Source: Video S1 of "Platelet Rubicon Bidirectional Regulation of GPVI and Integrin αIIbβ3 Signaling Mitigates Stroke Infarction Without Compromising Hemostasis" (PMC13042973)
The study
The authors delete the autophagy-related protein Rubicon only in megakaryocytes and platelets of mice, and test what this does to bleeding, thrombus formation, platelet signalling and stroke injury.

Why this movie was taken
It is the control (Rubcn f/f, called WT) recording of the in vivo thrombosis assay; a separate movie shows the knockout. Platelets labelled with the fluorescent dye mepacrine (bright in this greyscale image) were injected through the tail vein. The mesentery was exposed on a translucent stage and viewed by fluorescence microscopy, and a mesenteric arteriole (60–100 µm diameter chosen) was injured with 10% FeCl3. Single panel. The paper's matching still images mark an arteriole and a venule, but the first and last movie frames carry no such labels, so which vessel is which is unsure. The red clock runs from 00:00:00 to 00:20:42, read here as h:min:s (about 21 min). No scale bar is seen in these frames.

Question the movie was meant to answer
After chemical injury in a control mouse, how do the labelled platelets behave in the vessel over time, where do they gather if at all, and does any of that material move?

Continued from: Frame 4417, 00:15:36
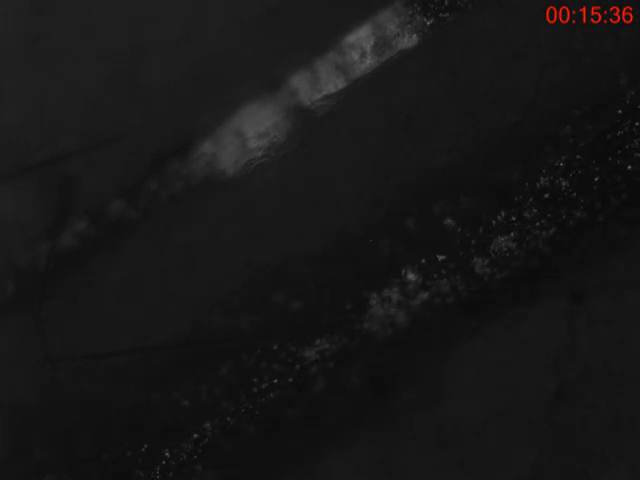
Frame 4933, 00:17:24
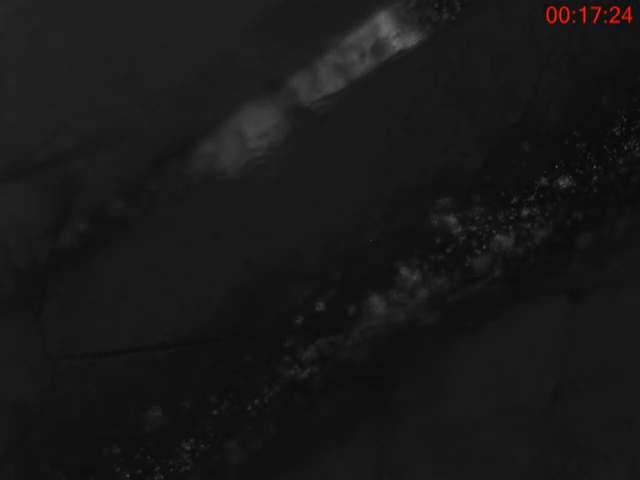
The wider vessel's platelets are now building lasting aggregates, so a second, slower thrombotic response is under way there. The mid-vessel group keeps its place throughout. By 17:24 it consists of several compact clumps, with a hazy band joining it to the neighbouring group. Another clump gathers near the wall facing the injured vessel, clear by 17:07 and denser by 17:24. Persistence of the mid-vessel group for about five minutes favours wall attachment and αIIbβ3 bridging over purely reversible clumping. FeCl3 spread and slowed blood remain possible triggers. Single platelets still change position between the clumps, so this vessel isn't visibly blocked. Some of the haze may be defocus, as the main thrombus's edge strands soften too.

The main thrombus stays anchored and sheds no visible fragment. Its body keeps dimming, but material near its exposed face brightens by about two fifths, first at the corner and, by about 16:50, as a bright band across most of the vessel's width. Fresh, still-loaded platelets joining there would explain this, and single platelets beyond it still drift toward it. Its edge moves forward only slightly, so the new cells mainly fill in and thicken this end.

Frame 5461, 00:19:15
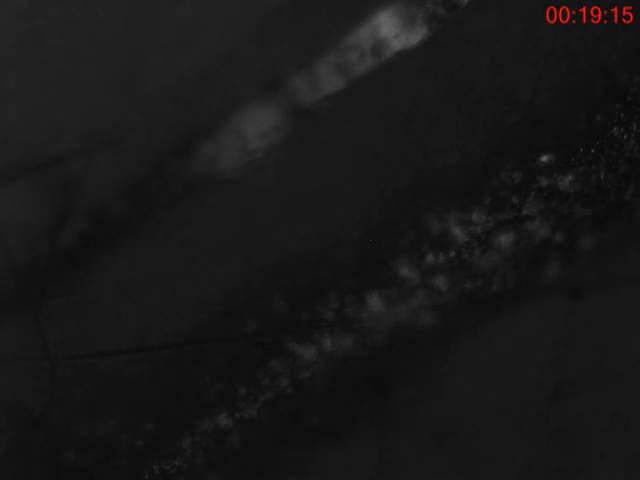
The wider vessel's thrombotic response is spreading along its length, as separate aggregates become a nearly continuous, still porous string. Two mid-vessel clumps keep their places throughout, which strengthens the case for wall attachment and αIIbβ3 bridging. Small knots fill the gap beside them. Toward one end, scattered platelets give way to a chain of little clumps, clearest by 18:57–19:15. Another compact clump appears near the wall by about 18:21 and stays put.

Fewer crisp single platelets remain between the clumps, so capture or slower blood may be using up or stalling the mobile ones. Defocus probably contributes, since the clump facing the injured vessel also softens and spreads. Single platelets still reposition at the opposite end, and dark gaps persist, so blockage isn't shown.

The main thrombus's exposed face advances, by roughly a fifth of the thrombus's width, as the crowded platelets next to it merge into hazy, solid material. Platelets beyond still creep toward it, so slow blood is probably delivering them. The rest of the thrombus keeps its place, dims further and sheds no visible fragment. Its edge strands fade in place, probably through focus or dye loss rather than detachment, and the outlying deposits have now faded into the background, through dye loss, defocus or actual loss.

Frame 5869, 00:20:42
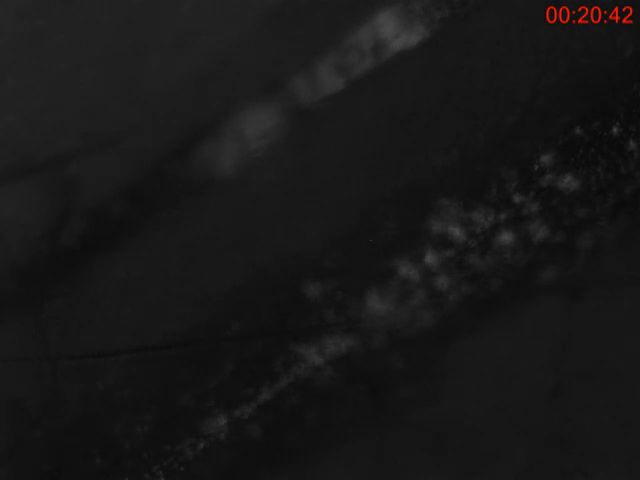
The wider vessel's platelets are reorganising from loose clumps into a cohesive aggregate with a long tail. Beside the anchored mid-vessel clumps, the chain of small knots progressively narrows, and by 20:12–20:42 it is a thin, nearly continuous strand along the vessel. αIIbβ3-linked platelets, probably with fibrin, may be contracting together or being drawn out by remaining flow. Loss of loosely held platelets from its edges could also thin it, though no fragment is seen leaving. At the opposite end, small clumps become more compact among single platelets, and another appears near the wall facing the injured vessel by 20:27 and stays. Dark gaps remain, so blockage isn't shown.

The main thrombus keeps its outline to the end. Its exposed face now dims too, so fresh capture has probably slowed there, though bleaching contributes. In this control mouse, platelets thus formed a durable thrombus after a lag, then a slower, looser response in the neighbouring vessel; no large embolus was visible in these frames.

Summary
Platelets catch on injured vessel wall, probably through von Willebrand factor, then recruit one another through secreted ADP, thromboxane, thrombin and αIIbβ3. Flow both supplies and removes them. In the narrower vessel, probably the arteriole, platelets already lined one stretch at 00:00, but their attachment turned over until about 04:01. Clusters then held and grew from 04:20 and nearly joined by 07:11. Their outline changed little after about 07:33, yet labelled platelets kept accumulating until about 09:00, when the signal peaked. The thrombus then dimmed in place without shrinking, through bleaching, mepacrine release or defocus; the outlying deposits had faded into the background by 19:15, perhaps with some real loss. One end stayed active: from about 10:50 single platelets crowded in slow blood against it, and from about 13:00 they were added there, so that its face brightened and finally advanced by a little under half the thrombus's width. In the wider vessel, platelets mostly passed singly until about 12:00, then settled in groups that became persistent clumps and, by 20:42, a porous aggregate with a thin tail.

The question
The movie answers this partly. It clearly shows where platelets gather: along the injured narrower vessel (00:00, 07:11, 09:08, 12:44), then later and more loosely in its neighbour (from about 12:00; 14:07; 20:42). As for movement, early groups came and went before 04:20, and the isolated cluster lost cells between about 06:48 and 07:36, but the main thrombus stayed anchored and no large embolus was seen. Late on, single platelets drifted slowly toward the exposed face, which is therefore probably the upstream end. Brief embolisation between frames can't be excluded. Near-occlusion is plausible from about 10:50, when blood beside the plug looks slow, but unproven, because flow, red cells and fibrin are unlabelled. Vessel identity is inferred, and one control recording says nothing about Rubicon's effect.

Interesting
1. The neighbouring vessel began to hold platelets about eight minutes after the first growing thrombi. FeCl3 may have spread, or its blood may have slowed. I am confident of the delay, unsure of the cause. The knockout recording also shows aggregates on the wider vessel's wall after the narrow vessel's thrombus, so this is not unique to this animal; FeCl3 is known to injure venules as well as arterioles [PMC4116643]. Confining FeCl3 to one vessel while tracking flow and endothelial damage would help separate these.

2. The attached thrombus dimmed steadily from about 09:10 while platelets in the wider vessel stayed bright (11:28, 14:07). Dense-granule secretion, bleaching or focal depth could explain this; confidence is high for the dimming, low for secretion. A second, non-secreted platelet label, P-selectin staining and reduced illumination would distinguish them.

3. Growth late in the movie was confined to the exposed, probably upstream face, where platelets arrived slowly and joined slowly. Stalled blood or weak local activation may limit incorporation. I am fairly sure of the drift and the added signal, unsure of the mechanism. Tracer beads would measure flow there, while calcium reporters and antibodies to active αIIbβ3 would test activation.

